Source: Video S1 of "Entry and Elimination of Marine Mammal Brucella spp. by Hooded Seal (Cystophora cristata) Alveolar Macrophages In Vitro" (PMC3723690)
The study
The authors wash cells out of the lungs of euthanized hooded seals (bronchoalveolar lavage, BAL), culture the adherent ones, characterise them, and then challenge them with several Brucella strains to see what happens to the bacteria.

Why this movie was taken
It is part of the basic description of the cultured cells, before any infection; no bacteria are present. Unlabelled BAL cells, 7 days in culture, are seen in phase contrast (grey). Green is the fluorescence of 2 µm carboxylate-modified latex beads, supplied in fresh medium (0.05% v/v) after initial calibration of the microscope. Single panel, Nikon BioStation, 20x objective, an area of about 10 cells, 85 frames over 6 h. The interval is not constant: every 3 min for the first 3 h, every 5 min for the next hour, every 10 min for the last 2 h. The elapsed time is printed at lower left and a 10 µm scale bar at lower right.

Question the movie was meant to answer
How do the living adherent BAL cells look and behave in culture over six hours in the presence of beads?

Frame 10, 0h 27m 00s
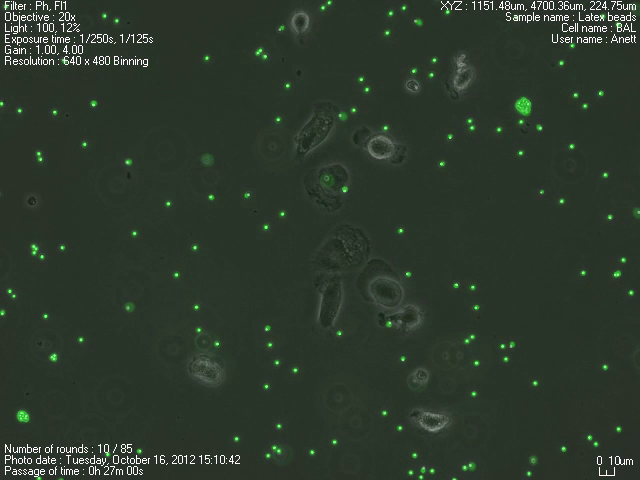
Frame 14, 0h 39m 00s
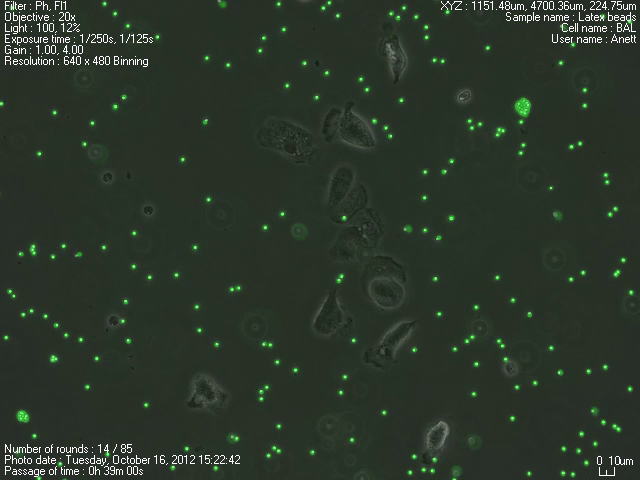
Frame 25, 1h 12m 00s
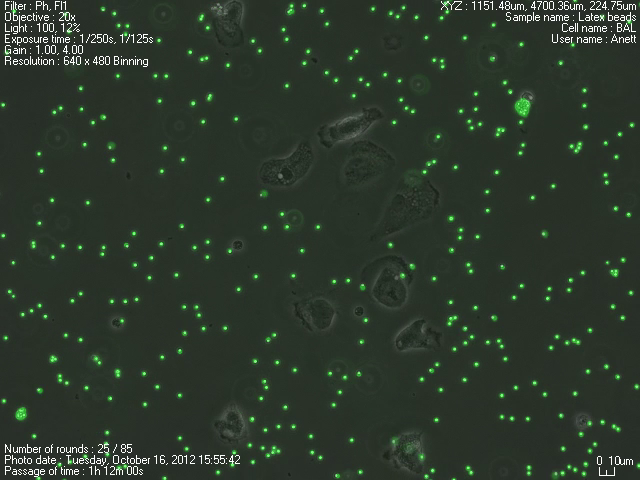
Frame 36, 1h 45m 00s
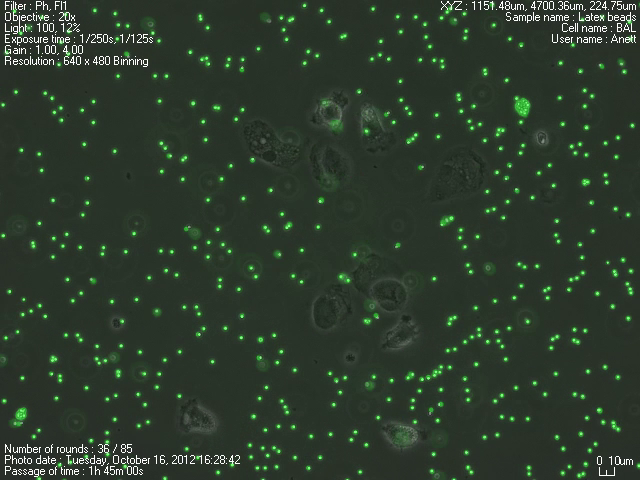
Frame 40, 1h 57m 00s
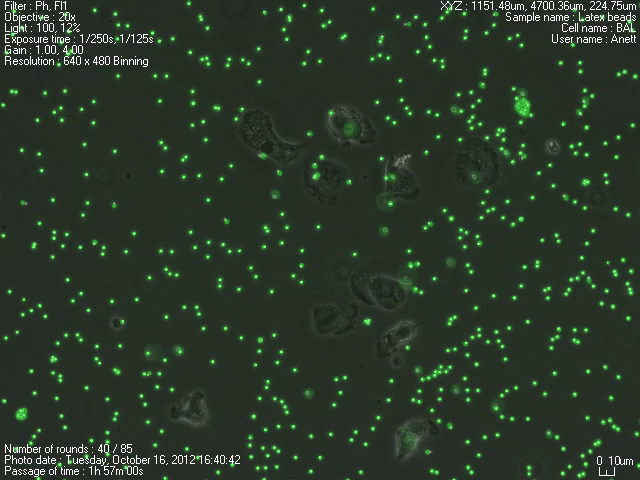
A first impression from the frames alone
A small refractile body wanders around the bead aggregate for about two hours, then disappears when a bead-carrying cell arrives. Seen: an oval phase-bright body, roughly 7-10 µm including its halo, shifts while neighbouring beads stay fixed. It approaches the aggregate, moves along its edge to the other side between about 57 and 78 min, then continues away, with a total shift of roughly 80 µm. It is still present at frame 53 and gone by frame 56, when the vesicle-cluster cell is there. At frame 58 a dark round body about 6 µm wide lies beside that cell's vesicles. Inference: it could be a small live cell (lymphocyte-like), a motile cell fragment or a loosely held dead cell, and it may have been engulfed or picked up. The notes treated it as debris and did not describe its motion. Brownian motion or slow flow could account for much of the shift in a non-adherent body of this size, so active motility is not established.

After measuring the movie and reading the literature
Drifting debris-like body vanishes on meeting a macrophage
A small oval body that seemed to wander for over two hours moved like the other loose bodies in the dish, carried by slow currents and random jiggling, and was lost from view when a debris-laden seal macrophage crawled onto it, so it was probably picked up, though its uptake was not seen.

Two things cannot be tested in this material: what the body is, since nothing labels nuclei or dead cells, and whether it ended inside the macrophage, since there is no z-stack and the 40x movie does not cover the spot.

The observation is real. One oval body is tracked in all 52 frames from 4 to 55. It enters with the beads, drifts right, moves round a bead aggregate at about frames 20-28, then more slowly downward, and is held among settled beads from about frame 45. The reader's numbers need correcting: net shift is 171 µm, or 109 µm from frame 10, and it is still free at frame 55.

The motion does not call for a living wanderer. Settled beads stay still, so the camera was stable. Three of three other loose bodies drift right in the same frames, at 3.4-6.1 µm/min against 2.1, and their steps point the same general way in 46 of 54 paired frames. The Methods confirm a medium change, so a slow current is a plausible but unmeasured cause. The random part of its steps gives 0.028-0.032 µm2/s, like its neighbours and like the thermal value near a wall, with an assumed wall factor. Its outline is constant in 30 measured frames and its axis is nearly randomised every 3 min. Against a simple common flow, vertical steps agree poorly, and detrended steps match for only one comparator. I therefore claim shared flow only for the slow rightward drift.

The end is probably pick-up, at about 70%. Contact and disappearance fall within one or two frames, and no free body is seen in six later full frames. The same carrier cell took a different dark granular body in S2 frames 49-50, and three bodies are taken up in S3. But two bodies in S2 passed within a few µm of cells untouched, so contact alone does not prove uptake. The dark round body at frame 58 is probably the carrier's earlier catch, because one is already there at frame 53.

The paper does not describe this body, but its Video S3 caption reports ingestion of dead cell debris by these macrophages, and dead-cell engulfment is well filmed elsewhere. What is left as new is one ordinary track. A viability dye, a membrane label and z-stacks would settle the body's identity and fate.

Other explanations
(1) Small live motile cell (lymphocyte-like): 7%. For: long net path, later slow shift not closely matched to the comparators in y. Against: no shape change in 30 measured frames, random axis turns, shared rightward drift with 3 of 3 bodies, no drift once among beads. A live but non-motile cell is not excluded.
(2) Motile cell fragment: under 3%, same evidence against.
(3) Pushed off, lifted out of focus or carried out of view without uptake: about 30%. For: the carrier is gone from view by frame 64, and 2 of 6 other encounters ended without uptake. Against: no free body beside the carrier or along its path.
(4) Stage drift or splice: excluded; settled beads do not move in 4 of 4 windows.
(5) The dark round body at frame 58 is the focal body: about 10%. A dark round body is already at the carrier at frame 53, and S2 shows this cell acquiring a dark granular body at 49-50; the focal body was bright-rimmed and oval.

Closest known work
Nearest: PMC3723690 itself (opened passages) - same cells and experiment, states that these macrophages ingest dead cell debris (S3). Left over: only this one body's track and passive transport, which the paper does not describe and which is ordinary physics. PMC6396166 (opened passages): time-lapse of mouse macrophages engulfing added apoptotic and necrotic thymocytes; same behaviour with labelled targets and proven uptake. PMC7262594 (opened passages): fly macrophages in vivo migrate to and envelop corpses or draw them in with filopods. PMC8401815 (opened passages): subtracts uniform drift and uses the Brownian remainder to classify non-motile particles; same logic, other microscope. PMC8191298 (abstract only): 3D imaging of macrophages engulfing erythrocytes.

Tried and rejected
Stage drift (settled beads still). Active motility as the main cause. A detrended step-by-step match with the comparators: mostly absent, so shared flow is claimed only for the slow rightward drift. The focal body at 40x in S2: outside the field. Template search after frame 55: no free body, but the matcher misses it next to beads, so only the visual check counts. "Contact always means uptake": rejected by 2 near passes. A check returned no output and was replaced by 29-30. Orientation values at frames 39, 42, 43 are disturbed by beads. Comparators were linked from hand-chosen detections; body C may be held beside a bead in frames 18-21. Local flow from unsettled beads beside the focal body was not measured.

